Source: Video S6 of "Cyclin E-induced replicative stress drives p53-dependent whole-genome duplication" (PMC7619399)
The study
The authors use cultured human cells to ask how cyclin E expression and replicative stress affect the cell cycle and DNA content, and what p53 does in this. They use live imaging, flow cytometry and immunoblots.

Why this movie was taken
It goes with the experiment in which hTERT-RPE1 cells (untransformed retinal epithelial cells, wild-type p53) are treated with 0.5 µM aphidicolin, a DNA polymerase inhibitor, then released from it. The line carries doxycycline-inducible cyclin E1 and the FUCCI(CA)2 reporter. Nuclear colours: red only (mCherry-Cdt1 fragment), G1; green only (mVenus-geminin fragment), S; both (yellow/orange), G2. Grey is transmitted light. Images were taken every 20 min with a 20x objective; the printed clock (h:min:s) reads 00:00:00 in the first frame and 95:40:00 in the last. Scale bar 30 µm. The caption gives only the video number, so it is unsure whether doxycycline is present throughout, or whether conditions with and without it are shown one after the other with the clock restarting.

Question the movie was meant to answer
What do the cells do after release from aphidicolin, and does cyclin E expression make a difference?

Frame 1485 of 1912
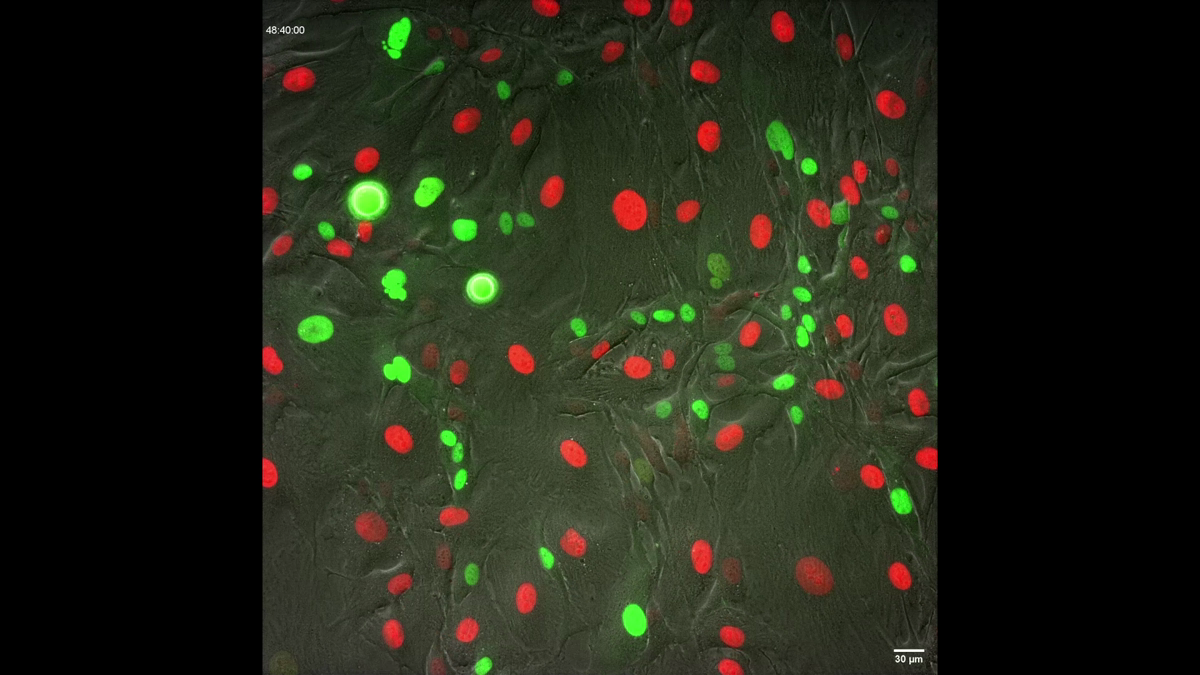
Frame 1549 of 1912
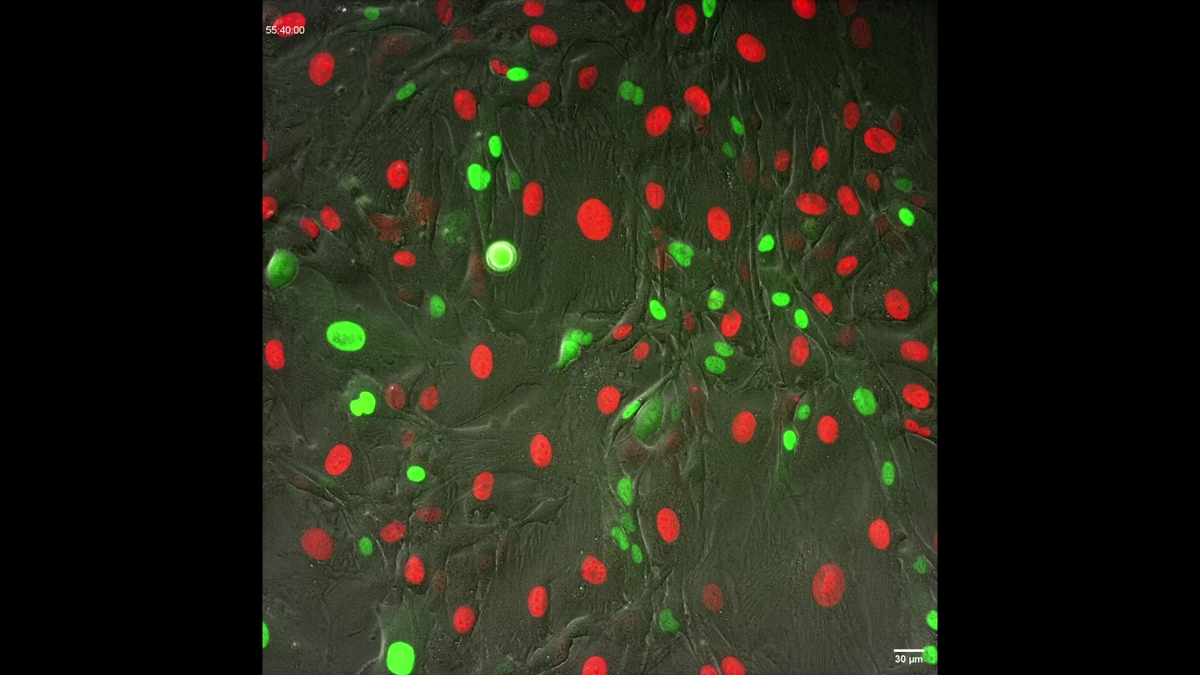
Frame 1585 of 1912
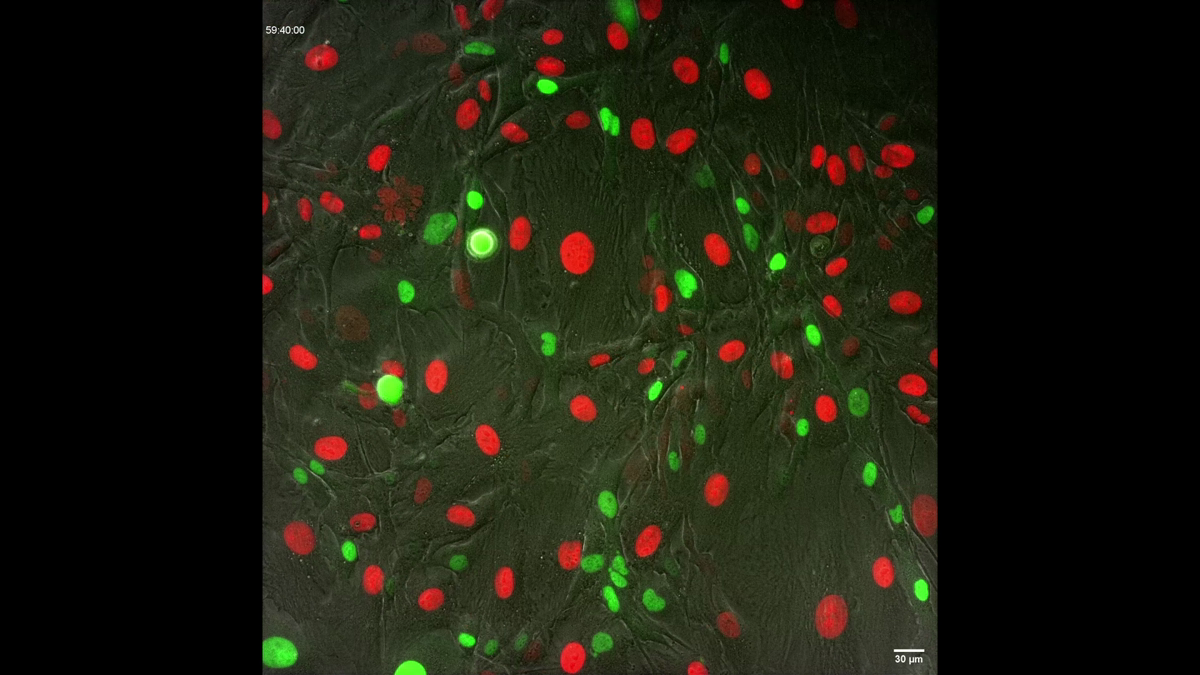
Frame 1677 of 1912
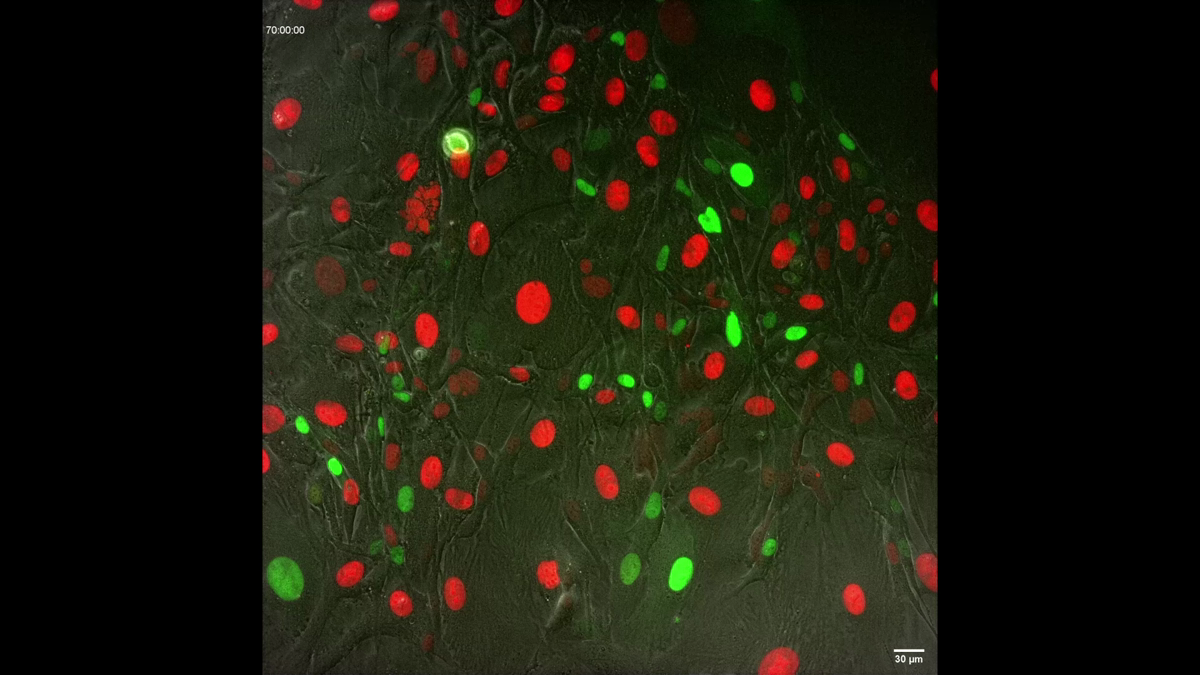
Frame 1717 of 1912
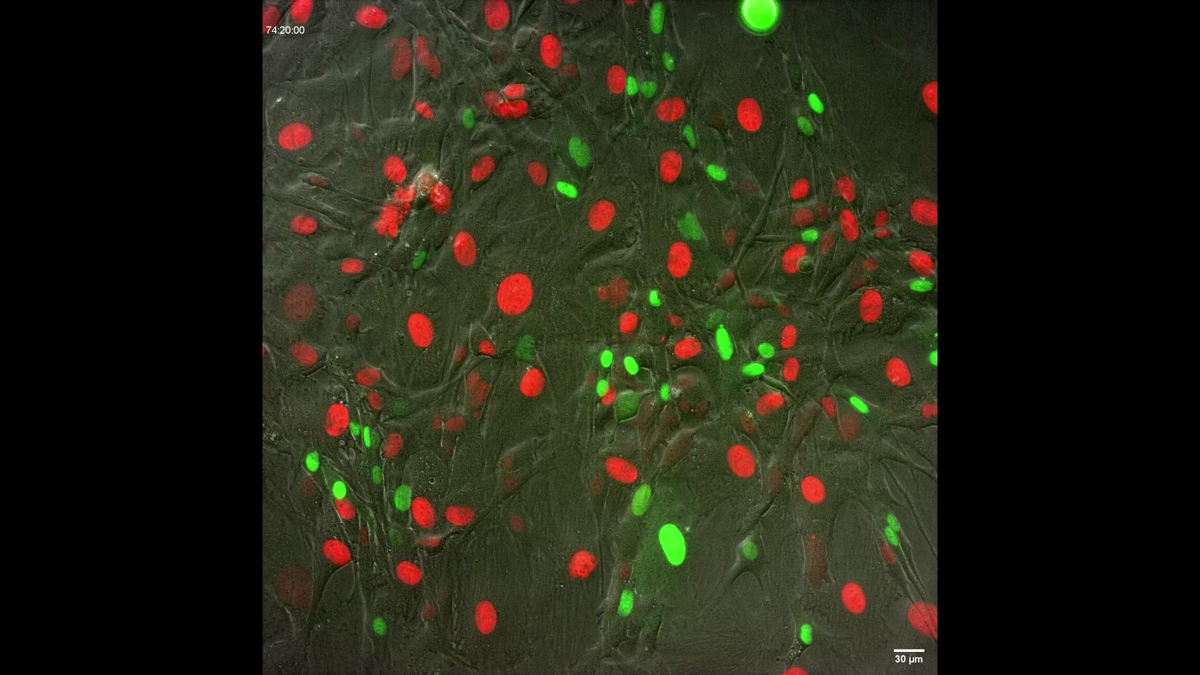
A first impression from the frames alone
One nucleus appears to raise and lose geminin twice in a row without mitosis, like an endocycle. Seen: this nucleus is geminin-bright near 48-49 h and loses geminin without rounding by about 51 h. Weak Cdt1 then disappears, and geminin is low but rising at 55 h and strong at 59-61 h. It is faint again at 66 h 40 min, and a large lobed nucleus there has lost geminin by 70 h. No rounding or daughters are seen at either loss. Established: geminin falls when APC/C-Cdh1 acts and returns when Cdh1 is silenced. Inference: induced cyclin E1-CDK2 may restart S phase soon after a skipped mitosis, so APC/C and CDK2 alternate in interphase and ploidy could rise by more than one doubling. The notes describe the first loss and regain. The second loss would turn a single skip into repeated cycling. Identity across the crowded interval is moderately, not fully, secure.

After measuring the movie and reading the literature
One skipped division; a second skip stays unproven
In cells forced to make cyclin E, one large nucleus skipped division and seemed to start copying its DNA again, as the paper already describes, but when its S/G2 marker faded a second time the G1 marker never came back and the nucleus was lost from view, so a second skipped division is not shown.

The deciding tests, DNA content, chromatin and S-phase foci, cannot be run: the movie has only two FUCCI colours and transmitted light. What follows is marker behaviour in hand-picked nuclei of one +Dox field.

The first half of the claim holds. The lobed nucleus is geminin-bright at 48 h and falls from 192 to background by 51.4 h. Weak Cdt1 persists and the cell is not seen to round. Cdt1 then goes and geminin climbs from 10 to about 118 between 53.6 and 61.6 h. In the paper's scheme this is G2, a short G1 without mitosis, then S. The weak point is frame 1505, where a giant cell leaving mitosis covers the nucleus; size, place and separate red behaviour favour one nucleus. It is not alone. Of 6 nuclei followed through a first loss without rounding, 3 regained geminin, and all 6 kept some Cdt1, barely so in one.

The second loss is a real fade but not a shown cell-cycle step. Geminin falls from 98 to 10 between 62 and 69 h. Cdt1 stays at 0-7 before, during and after, so neither an orange G2 nor a red G1 is seen. The nucleus turns ragged beside the remains of a cell that burst and is not found again. The first reader counted one decline as two sightings. A neighbour also fell twice, at 33-37 and 57-59 h. Its second fall also lacked Cdt1, and it too was lost from view. So Cdt1 returned after 0 of 2 second falls.

Several results speak against simply calling this death. Neither nucleus bursts; the neighbour fades smoothly; its Cdt1 was almost invisible even the first time; and the speed lies within the paper's RPE1 bypass range, 261 ± 134 min. I give a failing or covered nucleus about 0.5 and a second bypass about 0.3. The proposed alternation of APC/C and CDK2 is untested, and the paper argues that cyclin E-CDK2 need not oscillate.

Bypass then re-replication is the source paper's main result and the point of this movie. It also reports an additional round in one clone, near-octaploid in Fig S7D. Nearest outside work followed two FUCCI rounds without mitosis in paclitaxel-induced giant cells. What is left as new is a red-free second geminin fall in 2 nuclei, cause unknown. Main figures could not be viewed. A DNA marker with PCNA would settle it.

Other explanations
1. True second bypass (two endocycles). For: smooth fall, normal bypass speed, no rounding, 2 nuclei. Against: 0 of 2 regain Cdt1 and no nucleus is found later. About 0.3.
2. Geminin destroyed while Cdt1 is still being destroyed (exit from within S, a subset of 1 or separate). Fits 2 of 2 but untested. About 0.12.
3. Two nuclei joined at frame 1505, covered by the giant cell. Against: the giant's red patches stay red and become the multi-piece nucleus; the tracked one has the right place and size and loses red separately. About 0.15 (concerns the first half, independent of 1-2).
4. A brief mitosis between peaks. Gaps are at most 40 min and the nucleus is interphase-like at 1497-1501; only 1505 is obscured. About 0.05.
5. Bleaching, display or splice artefact: median green 46-55 during the fade and no repeated frames. Under 0.05.
6. Nucleus under another cell or out of focus: explains the vanishing, less well the long smooth fade in outline at 1629-1649; included in the 0.5.

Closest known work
PMC7619399 (opened, source): same bypass and re-replication, plus one near-octaploid clone of 4; left over is only a single-cell second geminin fall, which is not shown to be a cycle.
PMC5177773 (opened at passages), nearest outside paper: FUCCI in paclitaxel-treated ovarian giant cells, one cell with 'two changes from red to green (two rounds of DNA replication) in the absence of mitosis (20% of PGCCs)', nuclear area quadrupled. Same: FUCCI-followed repeated rounds without mitosis. Differs: cancer cells and drug, and red returns between rounds, which the second fall here lacks.
PMC12871375 (opened at passages): genotoxic-drug-treated breast cancer cells leave G2, re-enter S and reach 8N or more; CDK and PCNA reporters.
PMC1810247 (abstract only): APC/C oscillation and re-replication after Emi1 loss.
What is left as new: two nuclei with a red-free second geminin fall, cause unknown.

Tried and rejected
Automatic tracking for high-low-high geminin: 0 of 488 tracks without dox, 25 of 645 with dox, 137 of 1257 in S3. The 8 smoothest +Dox tracks were mostly swaps, mitoses or deaths. Two were re-followed from the start: one is a true loss, red phase and regain; in the other the loss is real, but its 'regain' is a different green nucleus moving in beside the red one. So none of the tracker counts is used, and no dox comparison is claimed. The focal nucleus was searched for at 1701-1837: green nuclei there come from elsewhere or cannot be linked. My first argument that the second fall was too slow for bypass was dropped after Fig S4D.

